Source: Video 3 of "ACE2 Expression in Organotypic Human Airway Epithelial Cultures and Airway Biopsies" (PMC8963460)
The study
The authors grow human airway epithelial cells in submerged culture, at an air-liquid interface and as organoids, and compare cell types and expression of the SARS-CoV-2 receptor ACE2 with uncultured cells and airway biopsies.

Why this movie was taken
It is part of the basic description of the organoids. Normal human bronchial epithelial (NHBE) cells were embedded in 50% Matrigel droplets and grown in airway organoid medium for up to 3 weeks; the exact age here is not stated. One organoid, one panel, live and unstained: bright-field, so grey levels are not a marker. No infection or drug treatment is mentioned. The camera is described as 100 frames/s; the printed clock runs from 0.00 to 9.40 s over 285 frames, about 0.033 s apart. Scale bar 25 µm.

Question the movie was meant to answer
Is there any visible motion in or on the organoid, and if so where and of what kind?

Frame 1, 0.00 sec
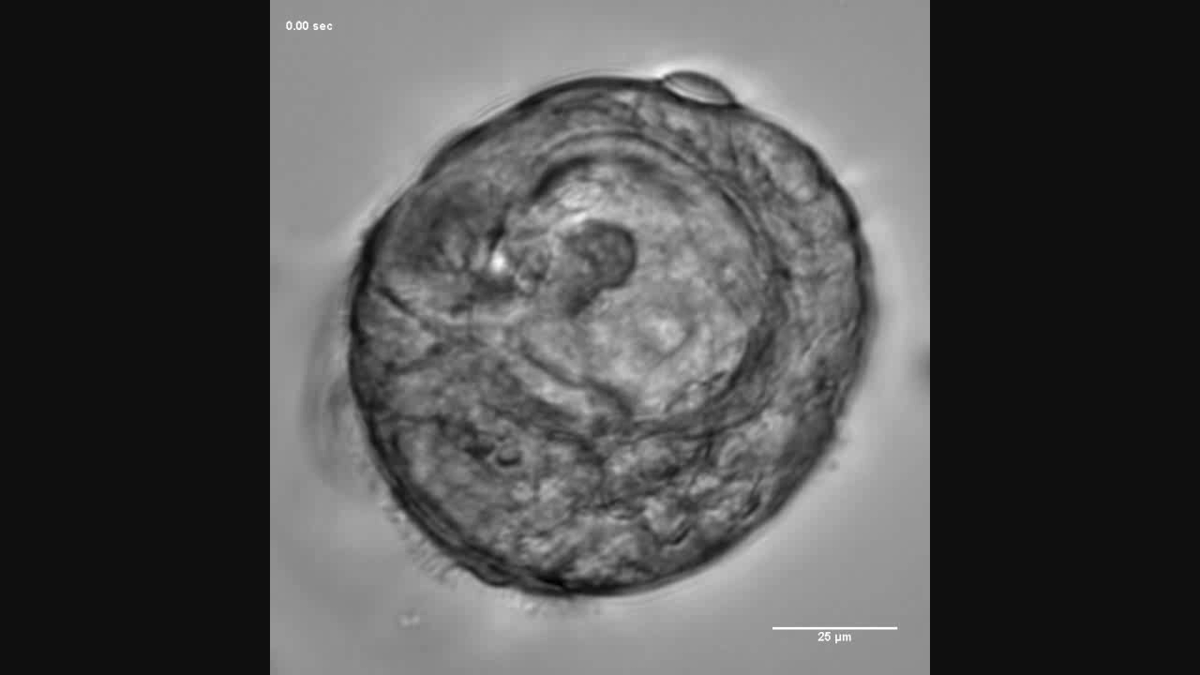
This is a living ball of human bronchial epithelium, about 100 µm across, grown from NHBE cells in Matrigel. In such organoids, basal cells divide and can give rise to secretory cells, which release mucins and fluid, and to multiciliated cells. Each multiciliated cell carries many motile cilia about 6–7 µm long, whose dynein motors bend them, usually around 10 times per second, to move fluid and mucus. In Matrigel the apical, ciliated face usually points into a closed lumen, although inverted polarity also occurs. The movie asks whether anything here moves, and on which face.

The epithelium looks intact and has a smooth, continuous outer boundary. It surrounds a rounded, paler space roughly 50 µm wide, probably the lumen, holding a dark lobed mass that could be mucus, shed cells or a cell bulging inward. The surrounding wall is thick and granular, especially below, where several cells probably overlap in depth. Most telling, the outer surface at lower left carries a fringe of fine hairs about 5–6 µm long, a length that fits cilia and suggests that some cells face their apical side outward. Basal protrusions or matrix fibres remain possible. One still cannot show beating; rapid, repeated bending would favour motile cilia.

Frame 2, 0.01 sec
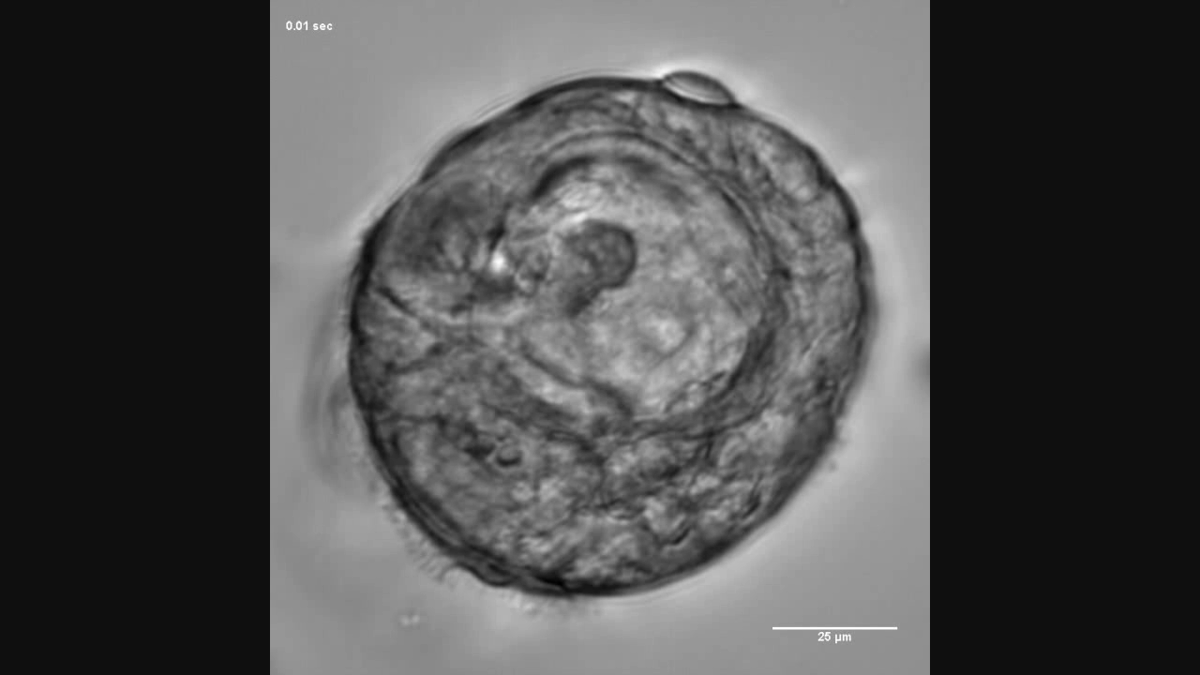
The epithelium holds its shape over this hundredth of a second: the outer wall, the cell borders and the dark lobed mass in the probable lumen all stay in place. Against this still background, the hairs on the lower-left outer surface look slightly different in tilt and curvature. Because the wall beneath them does not shift, drift of the whole organoid would not easily explain this, and a local change in the hairs fits better.

If they are motile cilia beating near 10 times per second, 0.01 s covers only about a tenth of a cycle, so a small change of posture is what dynein-driven bending would give. Two positions cannot separate that from passive jitter or image noise, so beating is still unproven. The test is whether the same hairs swing out and return. The lumen gives no sign of ciliary motion yet, but this interval is too short to exclude it.

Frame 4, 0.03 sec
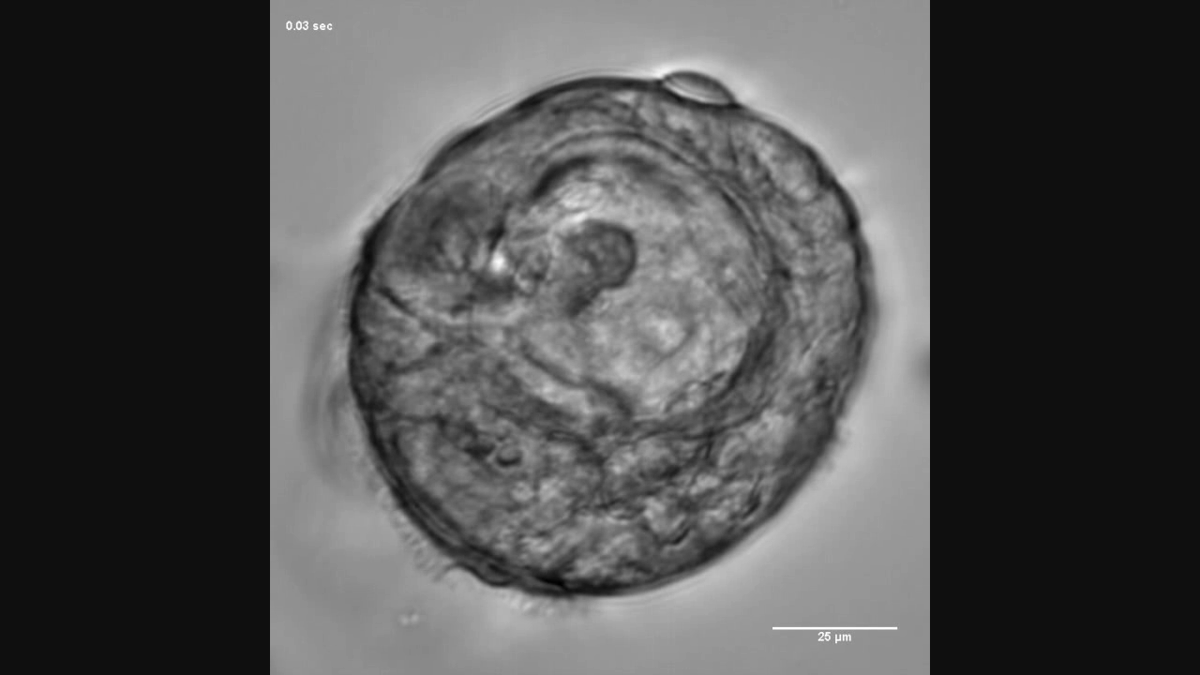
The hairs on the lower-left outer surface keep changing posture while the epithelium beneath them stays still, which strengthens the case for motile cilia on an outward-facing surface. Over 0.02 s the fringe looks less sharply combed and lies somewhat closer to the wall in places, and the curved hairs beside the small surface bulge alter their bend. The wall, the cell borders and the dark lobed mass do not shift with them, so this is not the organoid moving as a whole.

If these cilia beat near 10 times per second, this interval is about a fifth of a cycle, enough for dynein-driven sliding of microtubule doublets to change a bend noticeably. However, no hair can yet be followed through an outward swing and return, and compression can blur such thin structures, so beating remains probable rather than shown. Most of the lumen is unchanged, but a small patch at its lower-left rim, just beyond the lobed mass, flickers slightly more than the cells around it, so the interior may not be wholly still.

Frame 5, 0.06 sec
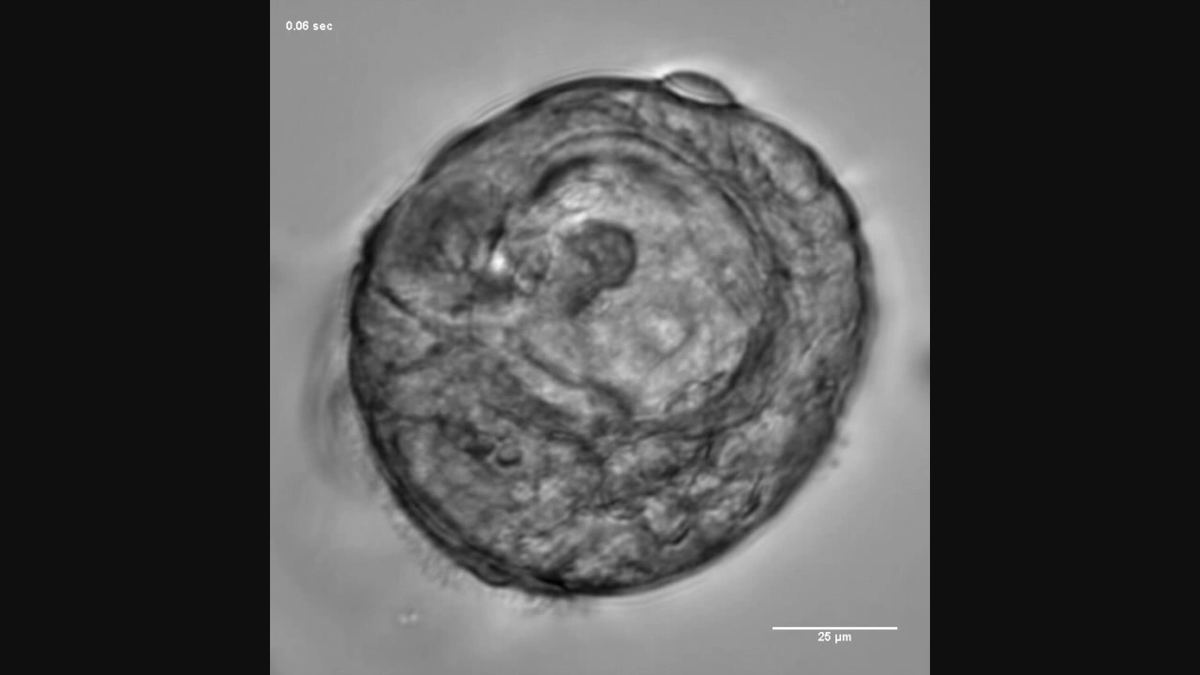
The outward-facing hairs have made their largest change so far, which is what active cilia would do over 0.03 s, roughly a third of a cycle if they beat near 10 times per second and a sixth if they beat near 5. Beside the small bulge, the dark curved hair or tuft that arched away from the wall is no longer seen in that pose, and finer hairs now point outward and down there. The fringe along the bottom has also rearranged. The bulge, the wall and the blurred material outside the left flank stay put, so neither drift nor a shift of the surrounding gel easily explains it.

Small projections on the lower-right flank also change well beyond the stillness of the cells beside them, so a second ciliated patch is likely there. Neighbouring hairs do not all change alike, perhaps because they are at different phases of the beat. A return swing is still needed to prove beating. Inside the outline, the small patch at the lumen's lower-left rim changes again. It could be cilia facing the lumen, or cilia on the outer surface above or below focus, seen end on. The lobed mass keeps its shape and place.

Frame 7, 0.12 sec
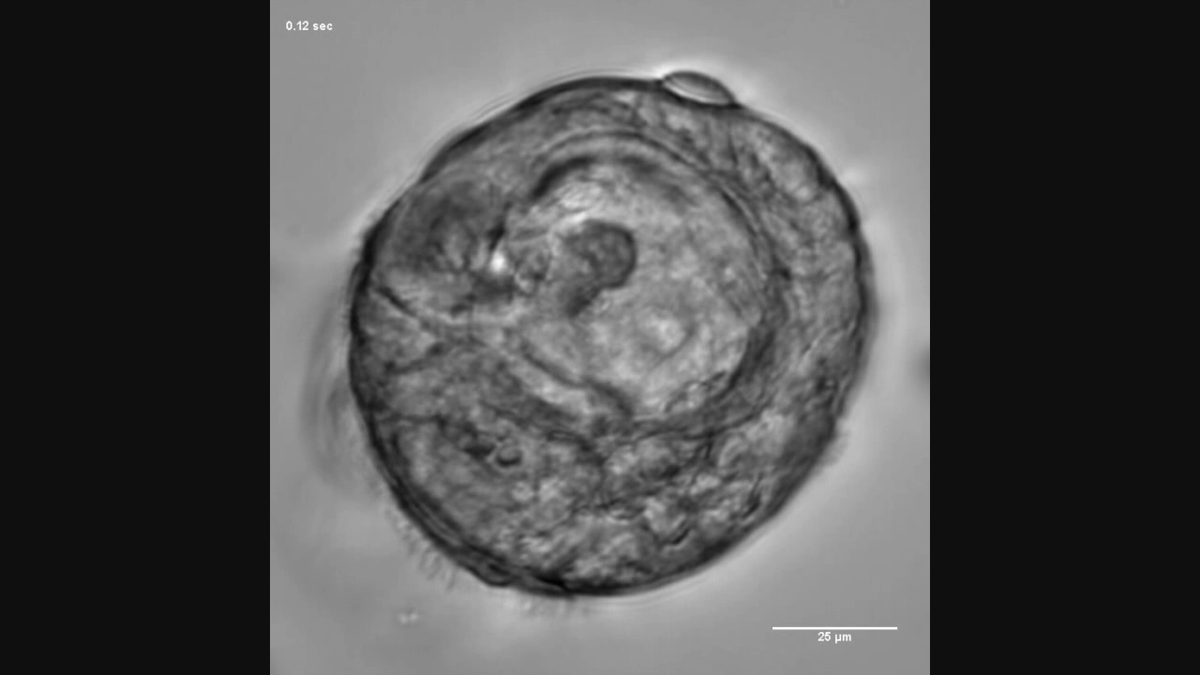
The outward-facing hairs have swung into nearly the reverse of their opening pose, which is more like an active ciliary stroke than slow drift. Beside the small bulge, fine hairs that pointed outward and down give way to a darker tuft about halfway through, and by 0.12 s the hairs form a slanted, roughly parallel row. The light-dark pattern of this row is opposed to that of the first moment, so the stroke has not yet come back. If half a beat takes about 0.1 s, these cilia beat nearer 5 than 10 times per second. Both rates have been reported for airway organoids elsewhere, about 4.7 per second for nasal and 9.4 for bronchial ones (PMC11806626).

The projections on the lower-right flank also change again, supporting a second ciliated patch there. The wall and cell borders stay fixed, so the bending is probably driven by dynein within the hairs rather than by movement of the cells beneath. Three small areas at the rim of the lumen, above the lobed mass, to its lower left and at the lower right, change more than the rest of the interior. This suggests further ciliated cells there, though the focal depth of those patches is unknown.

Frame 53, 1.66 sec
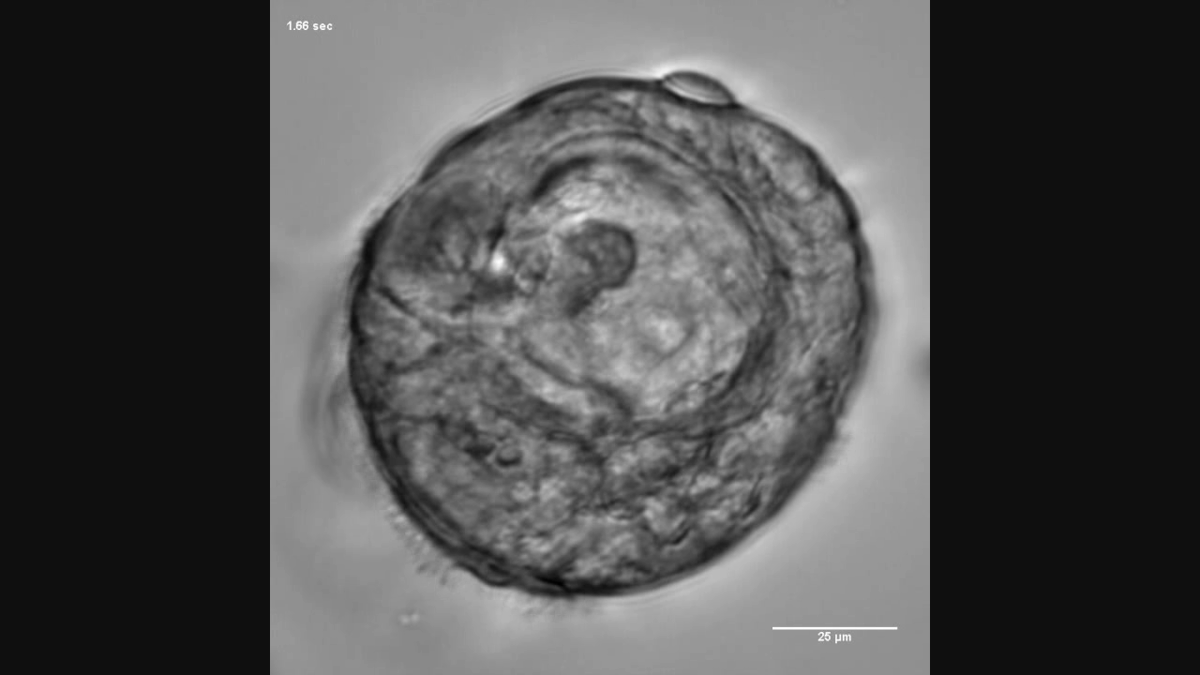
The outward-facing cilia are now clearly beating: the tuft beside the small bulge has swung out and back about every 0.19 s since the last moment, some eight strokes at 5–5.5 per second. Such repeated returns need ATP-powered dynein and would not come from passive settling. The current tufted pose at lower left is one phase of that beat, not loss of cilia. The moving fringe also continues, fainter, up the whole left flank at a similar rate, and the lower-right patch beats faster, about 6.4 per second.

The interior is active too. The three areas at the rim of the lumen pulse steadily at about 3.1, 3.6 and 4.5 per second, most simply because they carry cilia, either facing the lumen or on the outer surface out of focus. The lobed mass keeps its place and orientation but trembles by about 0.02 µm at the 3 per second of the patch beside it, so it is probably attached to tissue that this patch shakes.

The organoid has neither turned nor shifted. In other cultures, apical-out organoids can be moved by their cilia (PMC11714201), so the surrounding Matrigel probably anchors this one. The small particles beyond the fringe jiggle by about 0.2 µm without drifting off, as if gel holds them.

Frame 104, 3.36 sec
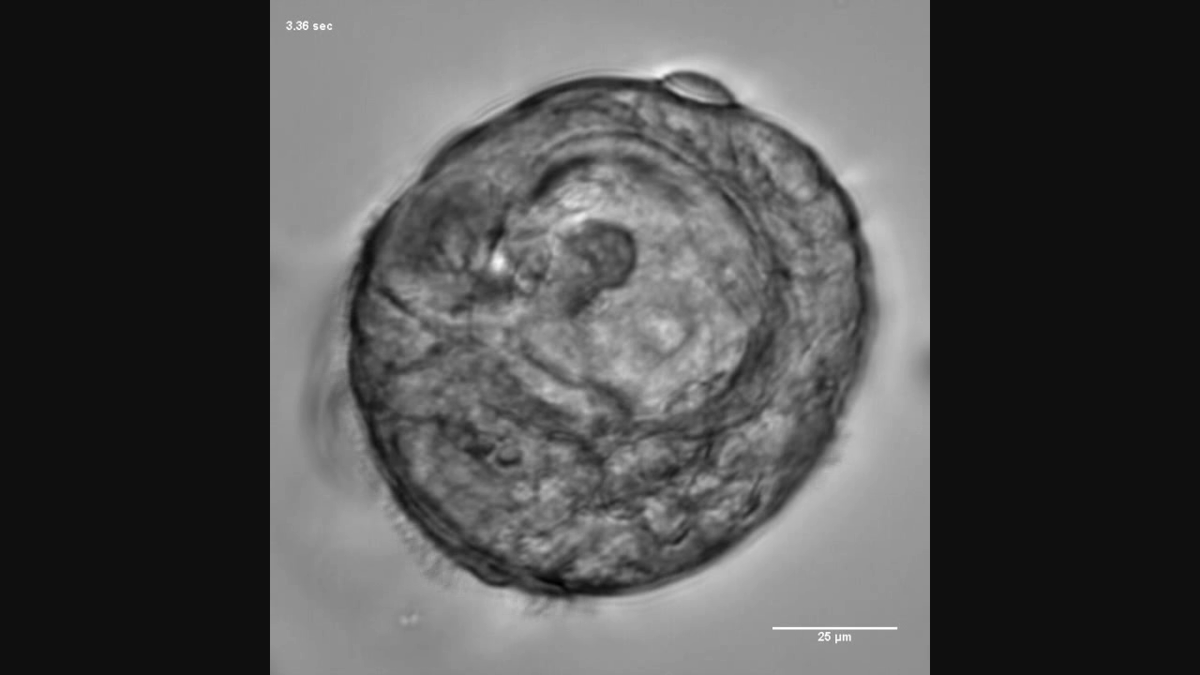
The outward-facing ciliated cells keep beating and the tissue has not otherwise changed. At a little over 5 beats per second, about nine strokes separate these two moments, yet the lower-left fringe covers the same stretch of wall. Its clumped tufts have given way to fine, slanted hairs, supporting the earlier reading that tufting was a passing pose and not loss of cilia. Over the last 0.2 s, about one full beat, the hairs pass between combed and hooked or clumped poses, as expected if dynein keeps bending them. The cilia below the bottom wall beat somewhat more slowly, near 4 per second, and those at lower right still at 6.4, so each patch keeps its own rate.

The areas at the rim of the lumen also keep pulsing at their separate rates, between 3 and 4.6 per second. The lobed mass neither turns nor drifts, but goes on trembling with the slowest of them, so whatever force acts inside rocks it without carrying it round. The wall and cell borders hold their positions, with no sign of rotation or contraction. The small particles beyond the fringe are jostled but not carried away, so they are probably trapped in gel.

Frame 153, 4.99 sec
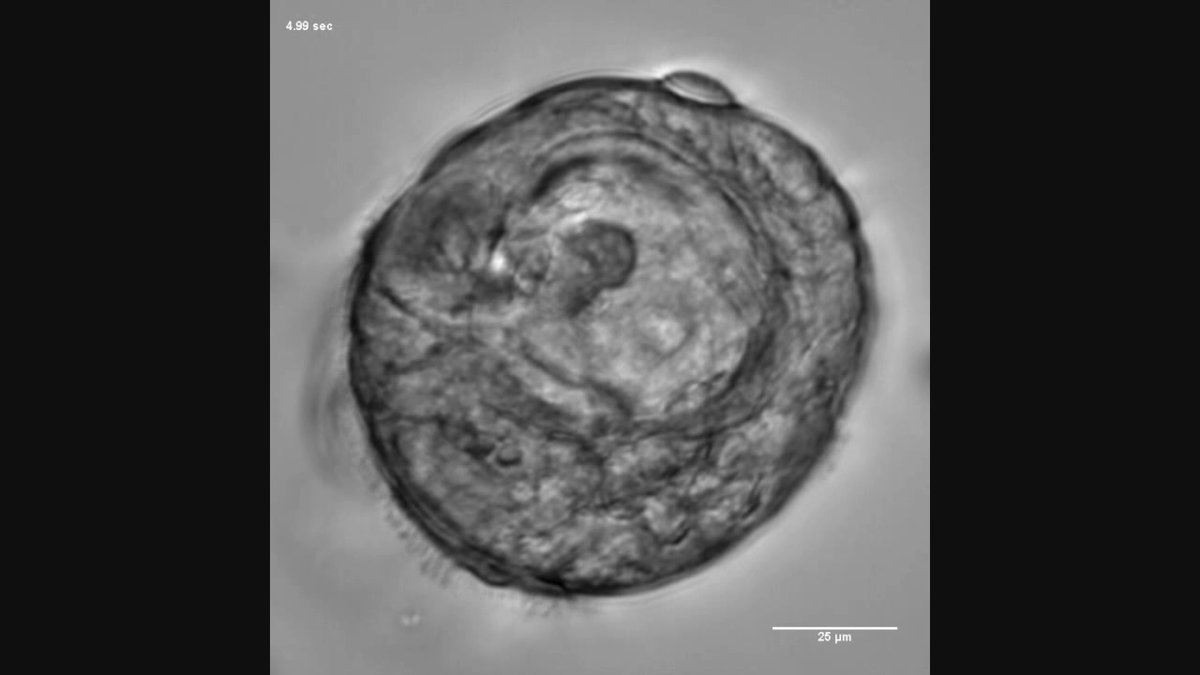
The outward-facing cilia are still beating at about 5 s, and the tissue around them has not visibly changed. The lower-left fringe occupies the same stretch of wall and reaches about as far out, while its hairs shift between finer slanted rows and darker, clumped tufts within a few hundredths of a second. The difference from the previous moment is therefore one of beat phase.

This pairing of moving shafts with a fixed footprint is what motile cilia should give: in multiciliated cells, basal bodies anchor each cilium in the apical cortex, so dynein bends the shaft while its base stays in place. The unshifted wall and cell borders agree with that, although basal bodies cannot be seen here. The luminal mass has neither turned nor drifted, but it still trembles slightly at about 3 per second, in step with the patch at the lower-left rim of the lumen. The other two areas at the rim keep pulsing too, so motion is not confined to the outer surface in this view. Whether those inner patches face the lumen or lie on the outer surface above or below focus remains open.

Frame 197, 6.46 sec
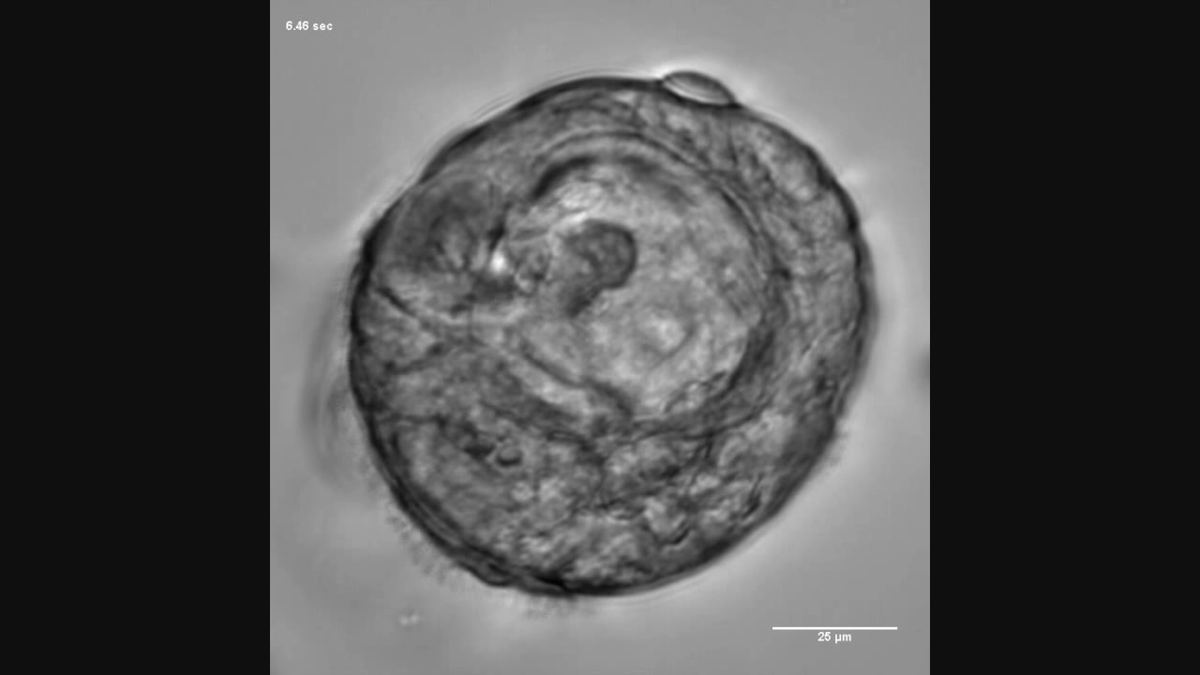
The outward-facing ciliated cells keep their cilia beating at about 6.5 s, still a little over 5 times per second at lower left, with no visible change in the state of the tissue. The lower-left fringe still occupies the same stretch of wall. Over the last 0.2 s its hairs pass between separate dark tufts and a finer, fainter fringe lying along the surface, so the softer look now is a beat phase and not a loss of activity.

Persistence without fading suggests that ATP keeps reaching the axonemes, where dynein uses it for each bend, though the force of the beat cannot be measured here. The particles just beyond the fringe jiggle by about 0.2 µm around a fixed place. They are not being carried away, so gel probably holds them while the cilia jostle it locally. The patch on the lower-right flank beats on at about 6.3 per second. The areas at the rim of the lumen continue at 3 to 4.5 per second, and the luminal mass only trembles, while the wall and cell borders remain fixed. The interior therefore shows local beating but no stirring that displaces the mass.

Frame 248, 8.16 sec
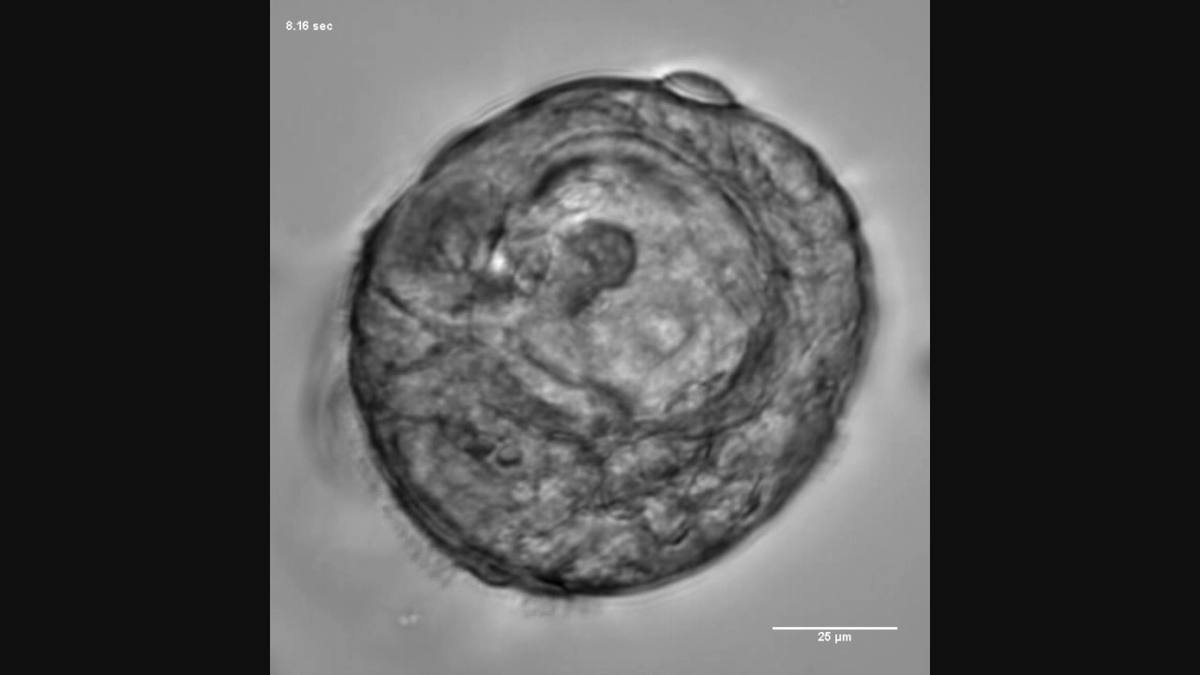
The outward-facing ciliated cells are still beating at about 8 s, and the tissue is in the same state. The lower-left fringe keeps its length, its stretch of wall and its rate of just over 5 per second. Its hairs alternate between distinct slanted shafts and a softer, partly clumped edge over the last 0.2 s, so the slightly more combed look now is a beat phase, not a stronger beat.

In airway ciliated cells generally, mitochondria packed beneath the apical membrane make the ATP that dynein spends (PMC10927548). Similar supply here could explain why activity continues, although mitochondria cannot be resolved. Neighbouring patches run at different rates, about 4.8 per second below the bottom wall, 5.3 at lower left and 6.4 at lower right, so they cannot be locked in one common rhythm. No clear wave can be followed along the fringe.

The particles beyond the fringe have not been carried off, and the organoid has not turned, so the beating produces no visible transport or rotation. The wall stays fixed, while the areas at the rim of the lumen keep pulsing and the luminal mass keeps its faint tremor.

